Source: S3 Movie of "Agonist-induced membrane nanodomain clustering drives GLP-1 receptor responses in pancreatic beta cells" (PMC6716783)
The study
The authors examine how the lipid surroundings of the GLP-1 receptor in the plasma membrane, and attachment of palmitate to the receptor's tail, relate to its behaviour and signalling in beta cell lines and other cultured cells when agonists bind.

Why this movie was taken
It is the wild-type half of a pair; the other movie shows a receptor with the reported palmitoylation site, cysteine 438, changed to alanine (C438A). The cells are INS-1 832/3 rat insulinoma cells lacking their own GLP-1 receptor and stably expressing human wild-type GLP-1 receptor with an extracellular SNAP-tag. Receptors were labelled for 30 min with SNAP-Surface 549, a fluorescent dye that marks tagged receptor at the cell surface (shown in grey; the only marker). The agonist exendin-4 (100 nM) was given and confocal imaging began immediately, at 37 °C, for 10 min at 0.33 frames per second (200 frames, about 3 s apart). Single panel; no clock or scale bar seen in the two frames checked.

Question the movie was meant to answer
Where is the labelled wild-type receptor in the cells during exendin-4 exposure, and does its distribution change over time?

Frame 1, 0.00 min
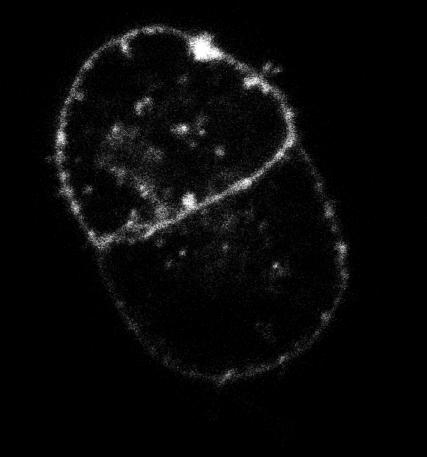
Two neighbouring INS-1 832/3 beta cells carry the human GLP-1 receptor, a class B G protein-coupled receptor whose outward-facing SNAP-tag holds the dye. When an agonist such as exendin-4 binds, the receptor activates Gαs, raising cAMP and thereby amplifying glucose-stimulated insulin secretion. In other work, active receptors cluster in cholesterol-rich membrane nanodomains and are rapidly endocytosed, then keep signalling from endosomes, recycle, or go to lysosomes. Palmitate on cysteine 438 may help steer the tail into those domains, and this wild-type cell pair provides the reference for C438A.

At this moment, with agonist just added, most labelled receptor is still at the plasma membrane, outlining both cells. The upper cell's free surface is brighter than the lower cell's, so it probably carries more receptor; their contact is bright partly because two membranes lie together there. The outline is uneven, with dense patches that could be receptor clusters, membrane folds or attached debris. Both cells already hold dim internal puncta, more in the upper one. Because the dye marks surface receptor, these are probably endosomes loaded by constitutive uptake during the 30 min labelling, though very early agonist-driven uptake cannot be excluded. Signal-poor areas inside the cells may include nuclei, which are unmarked.

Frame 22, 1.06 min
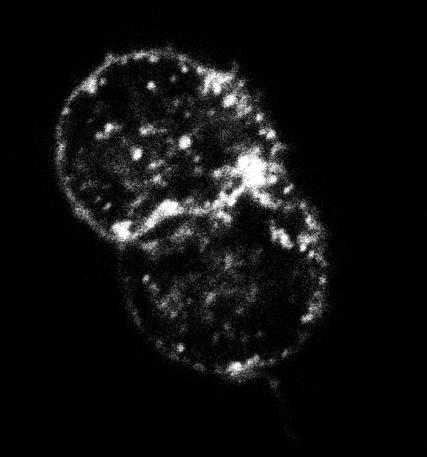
Both cells appear to be gathering agonist-bound receptor into clusters and starting to internalise it, as expected for exendin-4, though no untreated cell is shown for comparison. Bright puncta multiply first inside the upper cell, within about 12 s, and become plentiful in the lower cell from about 0.7 min; by 1.06 min each holds roughly twice its starting number. The nearly continuous outlines turn beaded, first around much of each cell and by 1.06 min most heavily beside the growing receptor mass. These beads could be surface clusters, forming pits or endosomes just beneath the membrane, which confocal imaging cannot separate.

The cells also change shape: their straight contact buckles after about 0.5 min, a notch deepens at one end, where receptor signal piles up, and the lower cell's outline shrinks by about a fifth. Cortical tension may be rounding the cells and folding membrane, though a focal shift could look the same. Total receptor signal in the section rises by about three quarters, so part of the internal gain must come from membrane or endosomes above or below entering it, not only from this outline. The upper cell's dense surface patch spreads and breaks up, making attached debris less likely. Much receptor remains at the surface: the upper rim has lost only about a tenth of its brightness, and the lower rim is, if anything, brighter.

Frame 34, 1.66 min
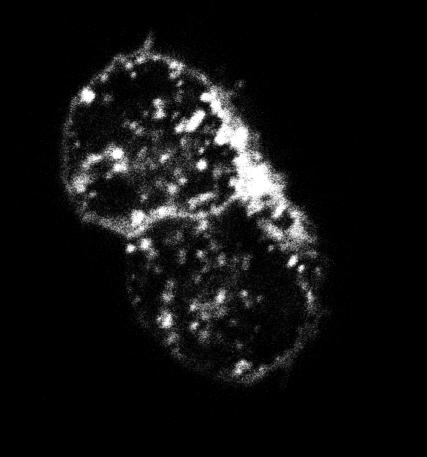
Both cells probably continue to internalise receptor, and they concentrate it increasingly toward one side of their junction. From about 1.26 min the receptor mass at the notch broadens, and by 1.66 min it forms a thick band along the upper cell's flank that continues onto the lower cell's shoulder. Large puncta gather on its inner edge, some elongated, which would fit endosomes clustering or fusing, perhaps after microtubule transport. The band also extends to the cell edge and fills the notch, so folded or ruffled surface membrane, cut obliquely, probably contributes. Its saturated signal prevents an estimate of how much receptor has entered.

The lower cell's diffuse internal signal resolves into discrete puncta, clearest from 1.46 min, while its beaded outline becomes slightly fainter. The contact also dims after about 1.36 min. The clearest surface loss is on the upper cell, whose free outline dims by about a quarter in this half minute although total signal in the section keeps rising. That fits receptor leaving the surface and makes bleaching an unlikely cause; a focal shift as the cells change shape could contribute. Its far membrane remains labelled, so uptake is incomplete.

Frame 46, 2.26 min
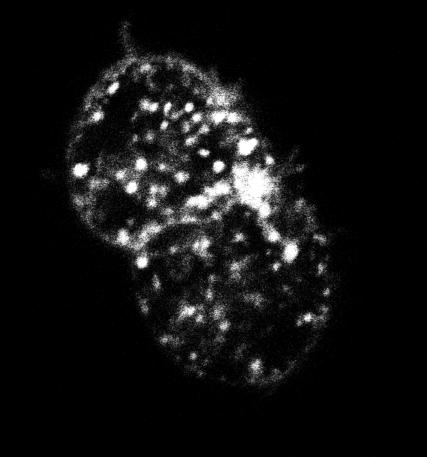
Both cells now hold their internalised receptor in rounder, discrete compartments, probably endosomes, with little sign of further surface loss in this interval. The band along the upper cell's flank holds until 1.76 min, then by 1.86 min breaks into a compact mass at the junction and separate large puncta. So the earlier impression of steadily increasing concentration on that side was only partly right. So abrupt a change fits folded membrane relaxing or leaving the optical section, as well as receptor moving inward. The mass that remains could be clustered endosomes, persistent folds or both.

In the upper cell, irregular clusters give way to rounder, well-separated puncta, abundant by 2.26 min. Endosomes may be fusing, separating and moving along microtubules, but individual ones cannot be followed reliably at this spacing. A row of puncta lines the upper cell's side of the contact, perhaps receptor recently taken up there. Both outlines stay thin and dotted but no dimmer than at 1.66 min, and puncta numbers are level. Uptake may therefore have slowed, or endosomes gathering just beneath the membrane may be masking continued loss. The upper cell's free pole carries a thin, receptor-bearing projection from about 2.06 min.

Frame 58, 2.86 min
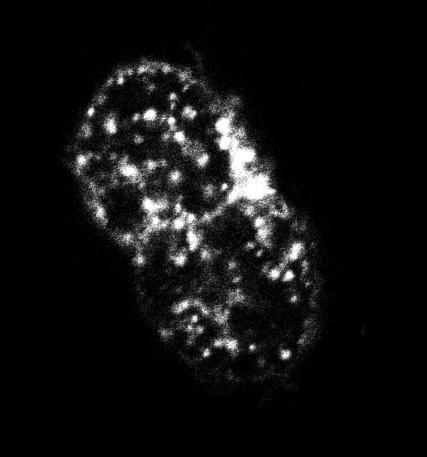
Both cells keep most of their visible receptor in mobile puncta, probably endosomes, and their main change is rearrangement, with further surface loss evident only in the lower cell. From about 2.56 min, large puncta along the upper cell's flank join the junctional mass, rebuilding a thick band by 2.66 to 2.86 min as the cytoplasm just inside it becomes signal-poor. The break-up still seen at 2.26 min was therefore reversible. Endosomes may be regathering there, perhaps along microtubules, but membrane folding or a focal shift could also restore the band.

The contact changes from a smooth arch to two scallops meeting at a cusp by 2.66 to 2.76 min, where puncta then crowd. This suggests that local cortical tension or protrusion is deforming the paired membranes. The lower cell gathers puncta deeper inside, and its rim roughly halves in brightness, consistent with surface depletion, though both outlines shrink by nearly a tenth, so the section or the cell's shape is changing too. The upper cell keeps a beaded rim of unchanged brightness, and its thin surface projection also carries receptor, so surface clearance remains incomplete.

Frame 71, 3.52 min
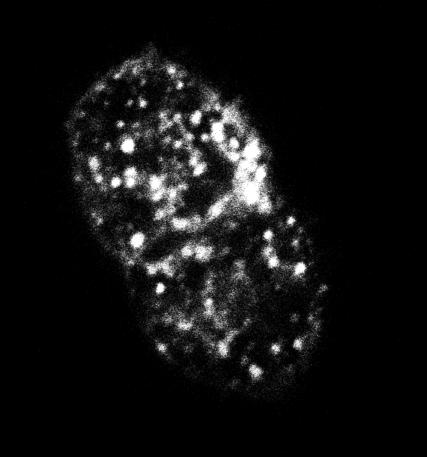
Both cells continue to rearrange receptor already in probable endosomes, without clear evidence of a new wave of uptake. The band along the upper cell's flank persists, but from about 3.22 min darker gaps open within it, and by 3.52 min its inner edge resolves into large puncta. At least part of it is therefore probably crowded endosomes, although hazy signal at the outer edge still allows for folded membrane.

The contact becomes a smoother line by 3.42 min. Puncta beneath the former cusp form a compact cluster inside the lower cell by about 3.22 min, then spread into a row parallel to the contact, with a signal-poor strip between. The cusp was therefore temporary and may have partly reflected lower-cell endosomes beside the membrane, rather than membrane deformation alone.

The upper cell's beaded rim becomes more diffuse from about 3.32 min. Its surface clusters may have been internalised, but an oblique section could also blur them; some receptor probably remains at the surface.

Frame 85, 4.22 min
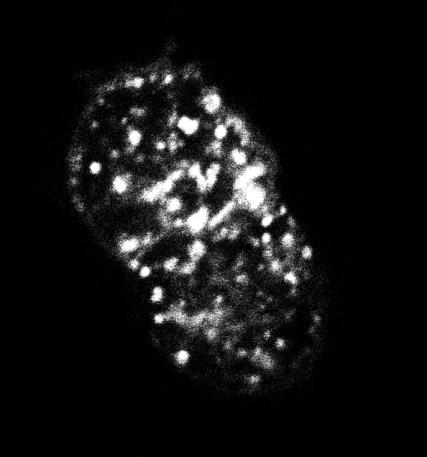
The upper cell is reorganising its internalised receptor into fewer, larger and partly elongated compartments. From about 3.87 min the band along its flank thins, leaving separate puncta and a compact mass at the junction, so this accumulation has dispersed a second time. Deeper inside, hazy clusters sharpen by 4.12 min into a chain, and by 4.22 min into bars and a V shape around a signal-poor area. These could be endosomes lining up, docking or fusing, or tubular endosomes of the kind that sort cargo for recycling; resolution cannot decide. The rod leading from the junctional mass runs near the contact, so it could instead be membrane seen edge-on.

The lower cell's row beneath the contact loosens, while puncta collect along its margin at the end of the contact away from the mass.

The upper cell's rim becomes dotted again but dimmer, by about a quarter overall and more between the dots. Its blurring at 3.52 min therefore partly reflected the section, but receptor has probably also continued to leave the surface, because total signal in the section does not fall. Some receptor probably remains at the surface.

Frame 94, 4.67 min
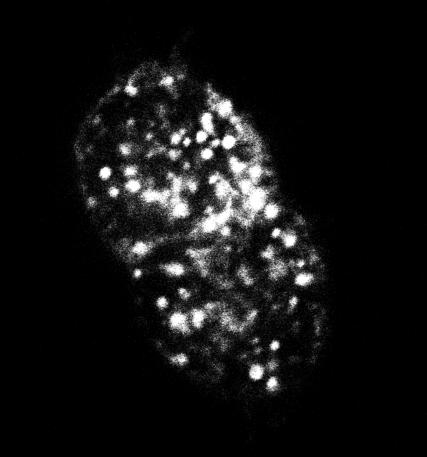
The upper cell's elongated receptor compartments prove short-lived: they rearrange within seconds into clumps and round puncta, so the shift to fewer, larger compartments noted at 4.22 min did not last. The V closes into one compact body by 4.32 min, and the bars curve round the signal-poor area by 4.37 min, then break into clumps by 4.52 min. This fits endosomes docking, separating or extending tubules, though overlap or movement through the section could look similar. The rod bends and swings away from the contact, which is visible separately as a faint line, so it is more likely a tubular endosome or endosome chain than contact membrane.

Between 4.52 and 4.62 min, a group of small round puncta replaces a large one near the upper cell's flank; it may have split, or others may have moved into focus.

The lower cell gains bright puncta near its far pole and near the side margin, probably through clustering or transport. Both cells keep faint rims, so surface clearance remains incomplete.

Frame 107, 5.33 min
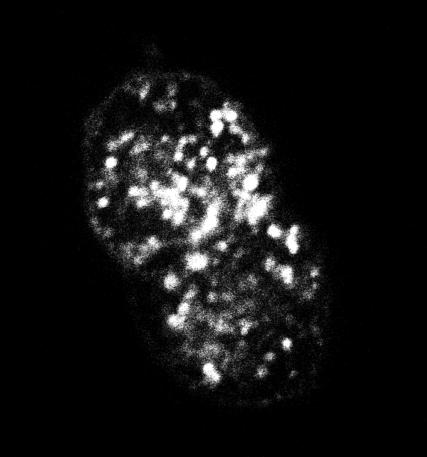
The upper cell increasingly holds its receptor in a dense, branching group of probable endosomes deep in the cell, while individual compartments keep joining and separating. Round puncta near its flank line up as an arc at 4.87 min and are separate again by 5.03 min, which fits brief docking better than stable fusion. Clumps deeper inside thicken from about 4.87 min, link with the rod near the contact into a V by 5.23 min, then part by 5.33 min into a central cluster and a curved rod. Transport along microtubules probably brings them together, though overlap in one section could mimic contact. They border a rounded signal-poor area, possibly the nucleus.

The haze along the flank's outer edge fades, leaving mainly puncta; membrane may have been internalised, unfolded or left the section. The lower cell loses some bright puncta from its far pole and side margin, while others sit near the contact. The contact line fades, yet faint rims persist on both cells, so some receptor probably remains at the surface.

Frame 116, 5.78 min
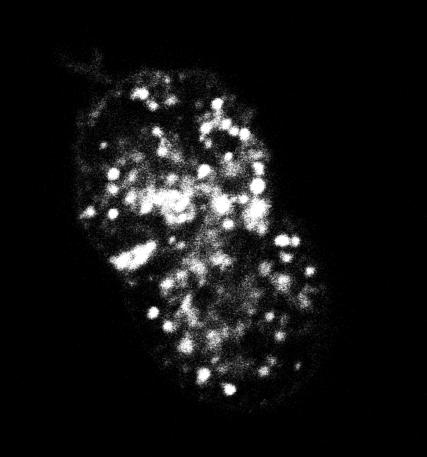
The upper cell gathers more of its probable endosomes into a belt across its centre. The curved rod noted at 5.33 min breaks into separate bodies by 5.53 min, and these lie against the central cluster by 5.63 min. This supports a chain of endosomes over a stable tubule. The belt probably reflects microtubule transport toward the cell centre, perhaps toward sorting or recycling compartments, though no organelle marker tests this.

A second accumulation forms quickly at the end of the contact away from the junctional mass: a few puncta from 5.43 min become a dense, elongated body by 5.73 to 5.78 min. Converging endosomes fit this growth, but its position at the cell edge also allows a membrane fold.

The lower cell goes the other way: its paired body at the far pole separates into two puncta by 5.43 min that stay distinct, its shoulder clump splits, and its large puncta under the contact dim, dispersing or leaving the section. Faint rims and the upper cell's branched projection still carry receptor.

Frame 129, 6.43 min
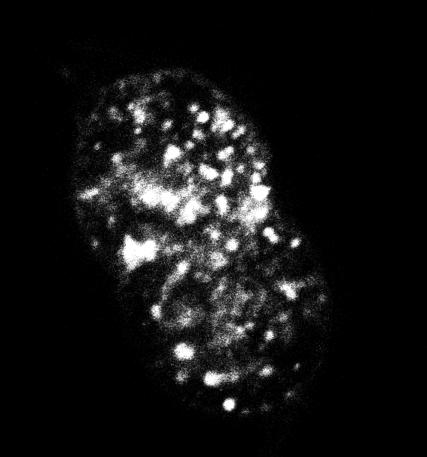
The upper cell keeps its central belt of receptor-rich compartments while those around it regroup. The belt becomes an oblique band by 6.13 min and persists, so it is longer-lived than earlier chains; endosomes may be held near a sorting or recycling centre. Near the flank, an arc of puncta draws together by 6.13 to 6.23 min, then separates, again suggesting reversible docking.

The body at the far end of the contact divides into two lobes by 5.88 min, rejoins as a rod by 6.23 min, and shortens into a lobed mass by 6.43 min. This favours clustered endosomes over a simple membrane fold, without excluding folding.

The lower cell develops a thin, curved strand linking puncta near its side margin by 6.33 to 6.43 min, possibly a tubular endosome or a membrane edge. Its larger bodies toward the far pole probably reflect clustering.

The upper cell's projection shortens and fades, retracting or leaving the section, but faint rims still carry receptor.

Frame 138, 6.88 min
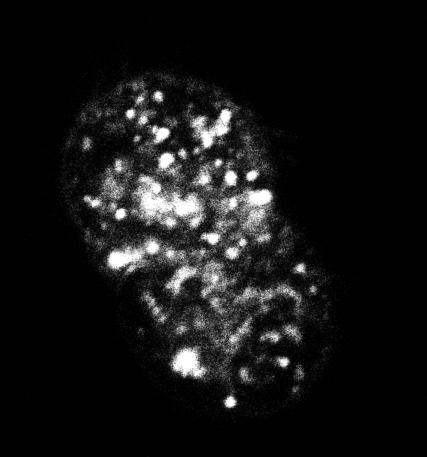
Both cells continue to redistribute receptor among probable endosomes, and the lower cell now forms more elongated compartments. Its thin strand breaks up by 6.73 min, leaving a short rod near the contact and puncta along the side margin, which supports a chain or fragile tubule over a membrane edge. By 6.83 to 6.88 min, an arc at its shoulder and short bars surround signal-poor areas, perhaps endosomes aligned around unlabelled organelles. Toward the far pole, one body enlarges abruptly by 6.53 min and persists as a neighbouring body disappears, consistent with clustering, though movement through the section could contribute.

The upper cell's central belt persists but loosens by 6.88 min into two dense cores within haze. The body at the far end of the contact stretches along it by 6.73 min, and a round punctum then separates from its inner end, further favouring clustered endosomes. The junctional mass dims, leaving one bright elongated body.

The upper cell's projection reappears from 6.53 to 6.73 min, so its earlier fading was not lasting retraction. The projection and faint rims still carry receptor.

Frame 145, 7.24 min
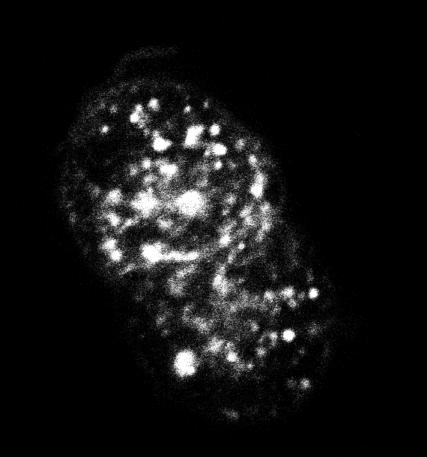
The upper cell condenses its central belt into two receptor-rich cores while breaking up accumulations near its edge. The belt's haze thins and a gap opens between the cores by 7.14 to 7.24 min, probably as endosomes pack around two foci, perhaps sorting or recycling centres. The junctional mass's last bright body fades by about 7.14 min, leaving scattered puncta; some then line the flank. A V-shaped group near the flank separates into distinct puncta by 7.14 min, again favouring reversible docking. Along the contact, the outer body dims as a bright body farther in gains a thin tail by 7.19 to 7.24 min, either a tubular endosome or a chain.

The lower cell's shoulder arc straightens into a row by 6.93 to 6.98 min, then becomes more punctate; its large far-pole body persists and rounds up.

The upper cell shows a new thin, curved, receptor-bearing projection at its free pole from 7.14 min, probably a membrane ruffle or filopodium, though it may have moved into the section. Some receptor therefore probably remains at the surface.

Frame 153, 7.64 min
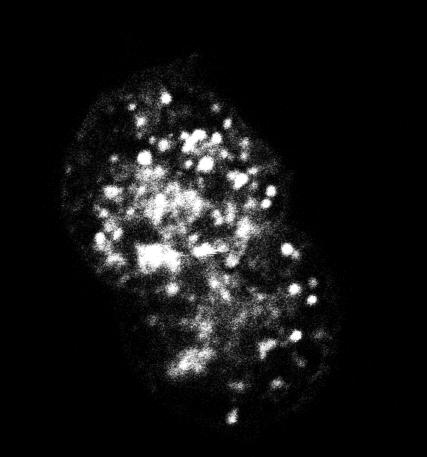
The upper cell loosens its central receptor store while building up the one beside the contact. The two cores join by 7.39 min, then spread into an irregular, hazy cluster by 7.49 to 7.64 min, so the condensation noted at 7.24 min was brief. Its central location persists, which fits endosomes exchanging around a sorting or recycling centre, although axial movement could also blur it. Along the contact, the tail breaks up by 7.29 min, favouring a chain or fragile tubule, and the body widens into a dense block by 7.39 to 7.49 min, probably by gathering neighbouring endosomes. The line along the flank resolves into separate puncta.

The lower cell's large far-pole body elongates from 7.39 min and becomes a diffuse, granular patch by 7.64 min. It was therefore probably a cluster that is now dispersing, or tilting out of the section.

The upper cell's free-pole projection changes shape within seconds, briefly forking at 7.44 min, then fades. This favours a mobile, receptor-bearing ruffle.

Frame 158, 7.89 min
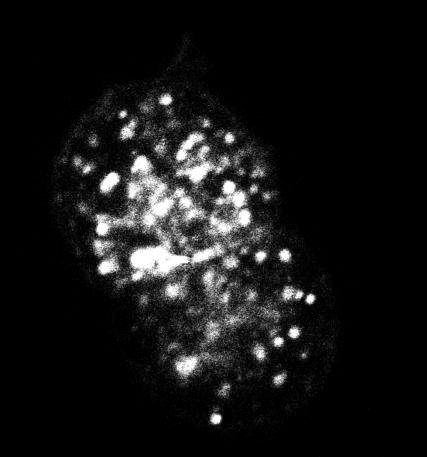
The upper cell's central store opens from haze into a branching network of probable endosomes. By 7.74 min receptor-rich strands cross the cell centre, one reaching toward the margin opposite the flank, and by 7.89 min they have become mostly clumps and puncta. This fits endosomes or short tubules moving along microtubules around a sorting centre, although sharper focus could also reveal detail hidden at 7.64 min. Near the flank, puncta form a ring around a signal-poor spot by 7.89 min, perhaps docking around an unlabelled organelle.

Beside the contact, the dense block stretches into a taper pointing at a neighbouring rod from 7.74 min. They may be linked by a tubule or simply lie aligned; no transfer of receptor is resolved.

The lower cell's far-pole patch contracts into a compact body by 7.84 min, so its dispersal at 7.64 min was temporary or reflected a tilt.

The upper cell's free-pole projection lengthens into a thin process by 7.84 to 7.89 min, making a filopodium more likely. It still carries receptor, so surface clearance remains incomplete.

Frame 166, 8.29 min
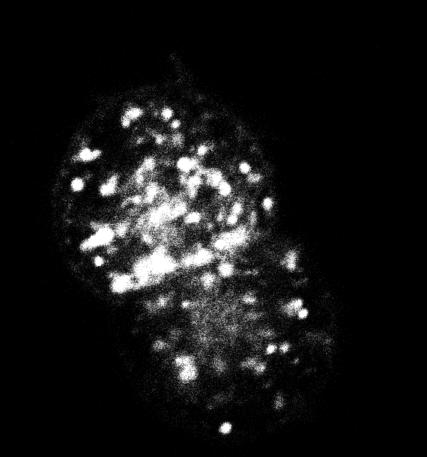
The upper cell now concentrates receptor along its contact with the lower cell. The block there joins the neighbouring rod by 7.94 min, and by 8.24 min the band stretches toward the flank, before resolving into a row of dense bodies by 8.29 min. This breakup favours crowded endosomes, probably delivered along microtubules, but so continuous a band along the contact means folded membrane remains possible. Fine straight strands at 8.09 and 8.24 min may be scan artefacts, so they are weak evidence for tubules.

The central network gathers into a dense core by 8.09 to 8.14 min, then becomes an oblique bar within haze, so the branching noted at 7.89 min was brief. The flank's ring opens by 8.04 min, fitting reversible docking. Opposite the flank, puncta cluster and then elongate.

In the lower cell, shoulder puncta join as a rod at 8.04 to 8.09 min and separate by 8.14 min. The upper cell's projection shortens and fades by 8.09 min, retracting or leaving the section; faint rims persist.

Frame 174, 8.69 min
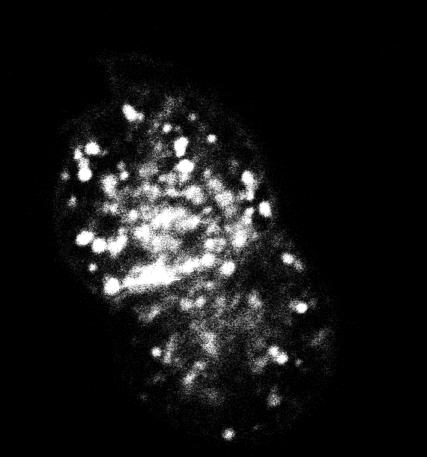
The upper cell keeps a large share of its visible receptor beside the contact, where crowded compartments repeatedly merge into a band. The row seen at 8.29 min reads as a continuous taper by 8.34 min, is lumpy at 8.44 min and smooth again by 8.54 min, while a round body stands apart at its outer end by 8.69 min. Such flicker fits packed endosomes shifting against one another, with folded membrane still possible.

Opposite the flank, the elongated body separates into three puncta by 8.54 min, so it was probably a cluster. The central bar persists until 8.54 min, then broadens by 8.69 min into haze studded with small puncta, as endosomes spread or shift axially.

In the lower cell, the far-pole body breaks up by 8.54 min and faint strands replace it, dispersing or leaving the section.

The upper cell's thin projection widens into a faint, receptor-bearing veil by 8.64 min, favouring a ruffle over the filopodium suggested at 7.89 min. Some receptor therefore probably remains at the surface.

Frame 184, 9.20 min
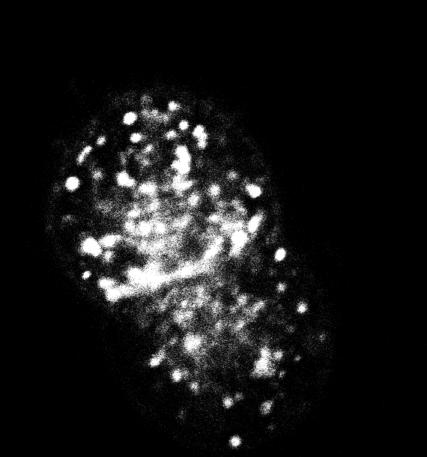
The upper cell keeps shuttling receptor among probable endosomes, and some of the assemblies now last longer. Two bodies between its centre and free pole join by 8.84 min and remain a single rod through 9.20 min, so stable tethering or fusion is more likely here than the brief docking seen before. Three puncta near the margin opposite the flank also merge by 8.94 min, then become a large round body with a tail. The central haze resolves into rows of puncta from 9.05 min.

The band beside the contact breaks into segments by 9.05 min, then by 9.20 min forms a smooth curve reaching toward the flank. The segments fit crowded endosomes, but the sharp, contact-following edge keeps folded membrane plausible.

The lower cell gains a compact central body from 8.84 min and more puncta toward its far pole by 9.20 min, through clustering or axial movement. The upper cell's veil fades by 8.94 min; very faint strands at 9.05 and 9.10 min may be short-lived filopodia.

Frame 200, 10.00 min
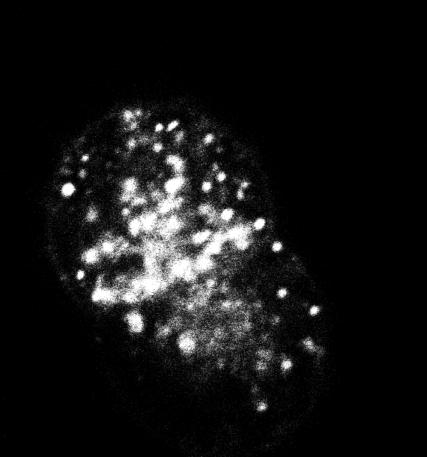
Both cells end the 10 min exposure with most visible receptor in probable endosomes and only faint, thin rims, the reverse of the starting pattern, consistent with extensive agonist-driven internalisation. Their free rims keep roughly a quarter to a third of their starting brightness. The cells' outlines are back to nearly nine tenths of their starting area and total signal in the section is more than twice its starting value, so bleaching or a smaller section alone does not explain the loss, though the fraction internalised cannot be measured.

The upper cell's rod seen at 9.20 min bends and breaks into separate bodies by 9.45 to 9.60 min, so the stable fusion suggested then is unlikely. The large body opposite the flank also splits by 9.60 min. Near the flank, bodies merge by 9.35 to 9.45 min into a dense mass that lasts until 9.85 min, then loosens. The contact band is smooth at 9.85 min but a row of lumps by 10.00 min, again favouring crowded endosomes over a membrane fold. The central store persists although its members keep changing, perhaps exchanging around a sorting centre.

The lower cell loses more receptor from its far half, which now gives about a fifth of its signal against about two fifths at 4.8 min. A lone punctum visible at its far pole since about 6.4 min, unusually long-lived here, splits and fades by 9.85 min. A body near the contact persists from 9.35 min. Endosomes may be moving inward or leaving the section.

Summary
Exendin-4 activates the GLP-1 receptor, which in other work signals through Gαs and cAMP to boost insulin secretion, then enters endosomes and is recycled or degraded. Here the dye follows receptor that was at the surface during labelling.

At 0.00 min both beta cells carry most of it in their plasma membranes, with a few dim internal puncta. Puncta multiply within about 12 s in the upper cell and from about 0.7 min in the lower, roughly doubling by 1.06 min and then levelling off, while the outlines become beaded. The rims fade more slowly: the upper loses about a third by 1.66 min, the lower falls below its starting brightness only by 2.86 min, and both keep dimming until about 7 min. The outlines meanwhile shrink by about a quarter by 2.86 min, then largely recover.

Later, the cells mainly rearrange internal receptor. A band along the upper cell's flank forms by 1.66 min, breaks up, re-forms by 2.86 min and disperses again by 4.22 min. A central store builds up by about 4.8 min, forms a belt by 5.78 min and persists, and another accumulation grows beside the contact. Their members keep joining and separating, probably through microtubule transport and docking. At 10.00 min receptor is mostly internal, with faint rims remaining.

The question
Labelled wild-type receptor starts mainly at the plasma membrane and ends mainly in intracellular puncta, so its distribution clearly changes. The frames at 0.00 and 10.00 min show this best. Puncta appear mostly in the first 1.5 min, and 3.52 min already shows a largely internal pattern, but surface signal continues to fall to roughly a quarter to a third of its starting value. Later frames (5.78, 7.89 min) show redistribution toward the upper cell's centre and contact.

The movie therefore answers the descriptive question clearly, but its cause and rate only partly. It has no agonist-free control, endosome marker or membrane marker. Total signal in the section more than doubles, so material from above or below must enter it, and internal brightness does not measure uptake. The rims stay faint even after the outlines recover, so a smaller section alone does not explain their loss. The companion C438A recording keeps a strong outline for 10 min, so imaging need not erase surface signal; but that movie is partly saturated and starts with many puncta. One recording of each receptor cannot establish that the mutation makes the difference.

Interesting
First, the upper cell builds a persistent central store and a dense accumulation beside the contact, while the lower cell's far half falls from about two fifths to one fifth of its signal. Transport may be directed toward sorting centres near the contact. Recycling is slower after exendin-4 than after GLP-1, with a trend toward late endosomes and lysosomes in other beta-cell work [PMC7664906], so the store need not be a recycling compartment. I am moderately sure of the pattern in this section, but unsure of the cause. Volumetric imaging with Rab11, late-endosome, Golgi and centrosome markers, with and without nocodazole, would test it.

Second, receptor-rich bodies repeatedly join and part, including the rod that lasts from 8.84 min to about 9.45 min. This suggests reversible docking more than stable fusion, with moderate confidence because overlap looks similar. Faster three-dimensional imaging with two receptor dyes could test whether contents mix.

Third, the upper cell makes brief receptor-bearing projections early (2.26 min) and late (5.78, 7.89 min). They dim along with the rim, so they probably just share its residual surface receptor; nothing shows that they protect receptor or receive recycled receptor. Confidence is low. A membrane dye, an actin marker and a cleavable SNAP label that reports surface receptor would test this.

